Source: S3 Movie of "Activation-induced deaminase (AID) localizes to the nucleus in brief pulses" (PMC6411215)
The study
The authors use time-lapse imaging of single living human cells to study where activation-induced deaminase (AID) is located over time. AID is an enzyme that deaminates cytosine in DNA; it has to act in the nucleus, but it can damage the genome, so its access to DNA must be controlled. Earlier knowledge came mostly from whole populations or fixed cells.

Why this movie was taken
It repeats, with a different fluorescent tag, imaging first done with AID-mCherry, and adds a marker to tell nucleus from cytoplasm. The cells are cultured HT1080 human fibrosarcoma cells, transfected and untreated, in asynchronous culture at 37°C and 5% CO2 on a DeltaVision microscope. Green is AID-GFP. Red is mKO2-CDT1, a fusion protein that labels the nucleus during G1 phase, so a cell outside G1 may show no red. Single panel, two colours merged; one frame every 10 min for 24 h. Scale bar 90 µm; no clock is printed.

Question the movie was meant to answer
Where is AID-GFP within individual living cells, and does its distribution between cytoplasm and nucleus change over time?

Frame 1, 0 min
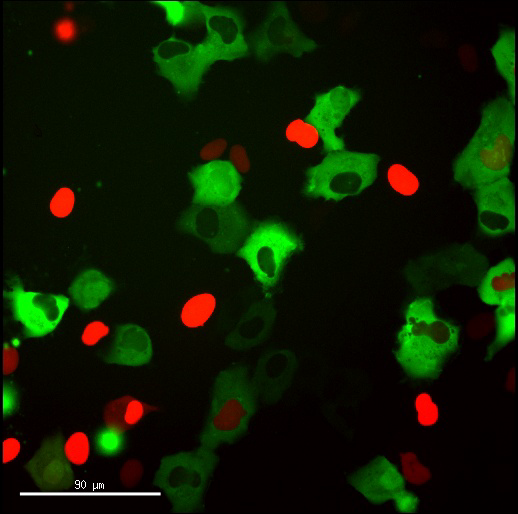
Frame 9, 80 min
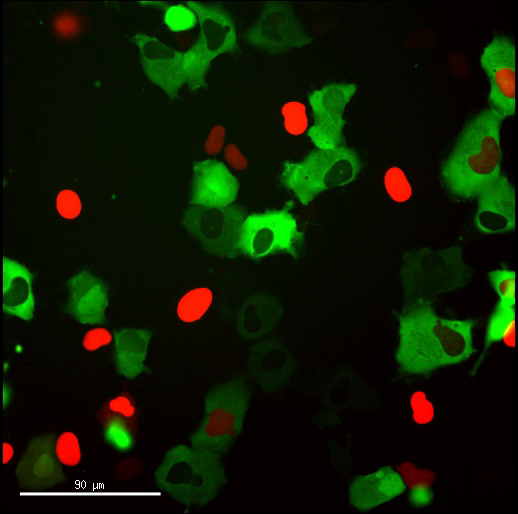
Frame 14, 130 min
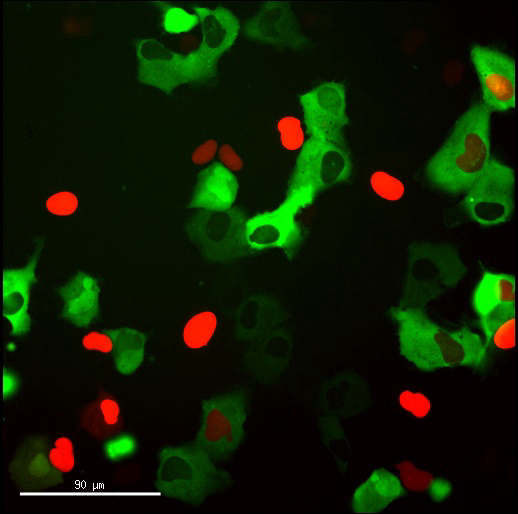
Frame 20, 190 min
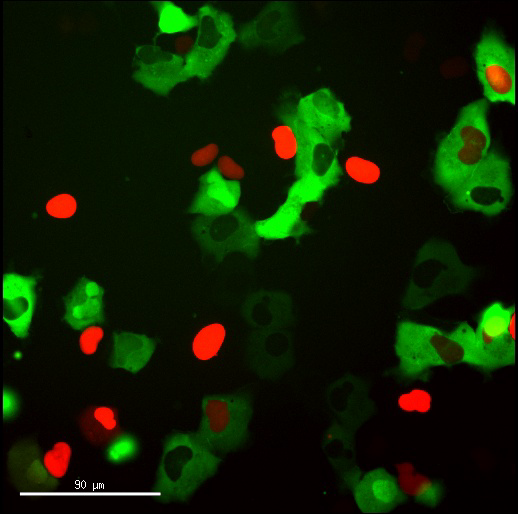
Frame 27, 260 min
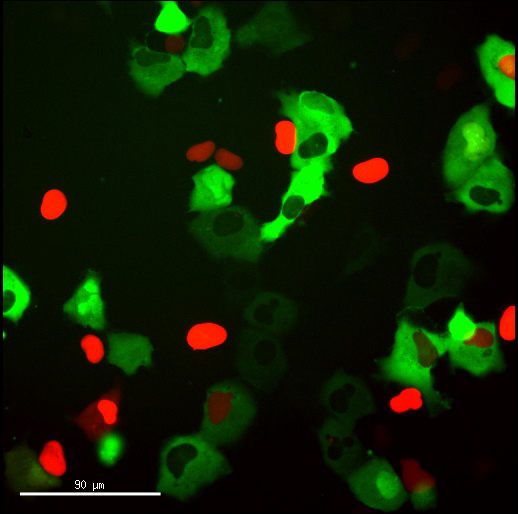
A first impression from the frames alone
MKO2-CDT1 leaves the nucleus in the same frame that AID-GFP enters, then returns. Seen (notes): at 120 min nuclear CDT1 falls by about a third, cytoplasmic CDT1 rises several-fold, AID fills the nucleus, and CDT1 is nuclear again by 130. Smaller CDT1 dips accompany pulses in two other cells. Known: transient nuclear-envelope rupture occurs in HT1080 cells and mixes nuclear and cytoplasmic proteins until repair. Inference: at least some AID pulses may start with a breach of the barrier and not with AID-specific import control. That would let any cytoplasmic mutator reach DNA. A general collapse of transport is the main rival.

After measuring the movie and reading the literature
Some AID nuclear pulses coincide with nuclear leaks
In 4 of 10 scored events in which the DNA-mutating enzyme AID filled a cell's nucleus, an unrelated nuclear protein clearly spilled into the cytoplasm at the same time and then returned, as a brief tear in the nuclear envelope would produce.

The decisive tests, an inert nuclear reporter and an envelope-rupture marker at 30-60 s intervals, do not exist in these data. What follows shows leakage; rupture is inferred.

AID must enter the nucleus to act, and the source paper describes this as brief pulses. The red marker, mKO2-CDT1, was added to outline the nucleus, but it also reports whether the nucleus holds its contents. I could score 10 AID pulses in 4 CDT1-labelled cells. CDT1 clearly spilled in 4 of 10 (3 of 4 cells), weakly in 2, and not detectably in 4.

The clearest case is the named upper-right cell at 120 min: nuclear CDT1 falls 39%, cytoplasmic CDT1 rises from 7 to 28 grey levels, and nuclear AID nearly doubles (5). The red fills the cell outline (2, 35), 58% of the nuclear loss appears in visible cytoplasm, and six other nuclei stay within 1% (28). Next frame CDT1 is 98% restored; AID clears one frame later. The kidney-shaped nucleus spills once clearly and twice weakly (20, 28). The third cell named by the first reader was not verified.

In S2, the cell printed as Fig 1B Cell 1 spills at two of its four pulses (20, 21); the paper's own trace shows the first drop without comment (17, 23). In S10, two events chosen from Fig 5 show export-deficient AID-F193A falling 15% and 29% as AID-GFP enters (39), although a neighbour fell 6% in the second case and the cytoplasmic gain there was small. The paper already reports this synchrony and leaves its cause open (25). One dim AID-negative cell with bud-like blebs leaks twice (29, 35, 37).

Rupture with rapid repair is known to mix compartments and to be followed by quick re-sorting (PMC10933478), and it fits the spills best. A transient collapse of transport predicts the same and is not excluded.

Against a general claim: the lower-centre S3 cell pulses twice, and the S2 cell twice more, without clear CDT1 loss. Missed leaks between 10-min frames are possible but untested. In the kidney cell AID climbs to 1.85 times cytoplasm while CDT1 recovers. One CDT1 dip had no AID rise (14). An untargeted S10/S11 detector paired few dips with pulses (35), but was not validated. S8 is weak and S12 inconclusive.

Searches found no paper linking AID pulses to rupture (19, 32, 33), within open titles and abstracts. New here are the measured CDT1 spills and the rupture proposal for some HT1080 pulses.

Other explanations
1. Transient collapse of nuclear transport (e.g. Ran gradient) without a hole: about 17% for spill events. Predicts the same mixing; 10-min frames and no envelope marker cannot exclude it. Bud-like blebs in one leaking nucleus favour rupture, weakly.
2. AID-specific import, retention or export control: about 5% for spill events, since CDT1 also leaves; but about 40-50% for the 4 pulses with no CDT1 dip and the long f25-31 overshoot.
3. Co-regulated export or proteolysis of CDT1/F193A: about 2%. Proteolysis disfavoured by cytoplasmic gain (28); F193A lacks CRM1 export (25).
4. Bleed-through, focus, codec, scaling: about 1% for f13 (red quadruples in cytoplasm at nearly unchanged green; six nuclei steady). Not excluded for the weak 1-2 level changes.
5. Mitosis: excluded for f13, nucleus stays intact.
6. AID or over-expression provoking rupture: untested. One AID-negative leaking cell suggests AID is not required; rates were not compared.

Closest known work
Nearest opened: PMC6411215 (source): the pulses and the F193A synchrony are already reported there; the CDT1 drop is plotted in Fig 1B but not discussed. PMC10933478 (passages opened): interphase rupture in cancer cells, mixing and rapid re-sorting; no AID passage was seen.
Left as new: the measured CDT1 spill into cytoplasm during 4 of 10 AID pulses, and the proposal that some AID pulses are ruptures.
Abstracts only: PMC8657813 (interphase ruptures), PMC4565580 (nuclear AID stability), PMC3852760 (damage-induced AID relocation). Vargas 2012 and Denais 2016 were seen only as citations. Searches 19, 32, 33 found no paper linking AID or APOBEC entry to rupture; they cover titles and abstracts of open papers only.

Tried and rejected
Untargeted S10/S11 detector (35): 77 and 57 candidate pulses, only 4 and 3 with a red dip over 10%. Taken at face value this speaks against; not used because candidates include impossible ratios and recovery of the paper's events was not shown.
Wrong S10 seeds (37), replaced in 39.
S2 track 33, f136: N/C 1.06 with no CDT1 dip; not scored because the cytoplasm ring was off the green cell (green 17).
S3 upper-right cell, f20-32: AID N/C rises slowly as the nucleus is cut by the frame edge, with no CDT1 drop; not scored (5).
S8 (30): 6 dips, 3 with cytoplasmic rise; areas change, weak.
S12 (35): crop too coarse.
Automatic leak search (20): one further AID-negative candidate (S2 track 23, f68) not checked; no AID-negative event found in S3.
Lag analysis (28): dominated by slow overlapping pulses, not used.

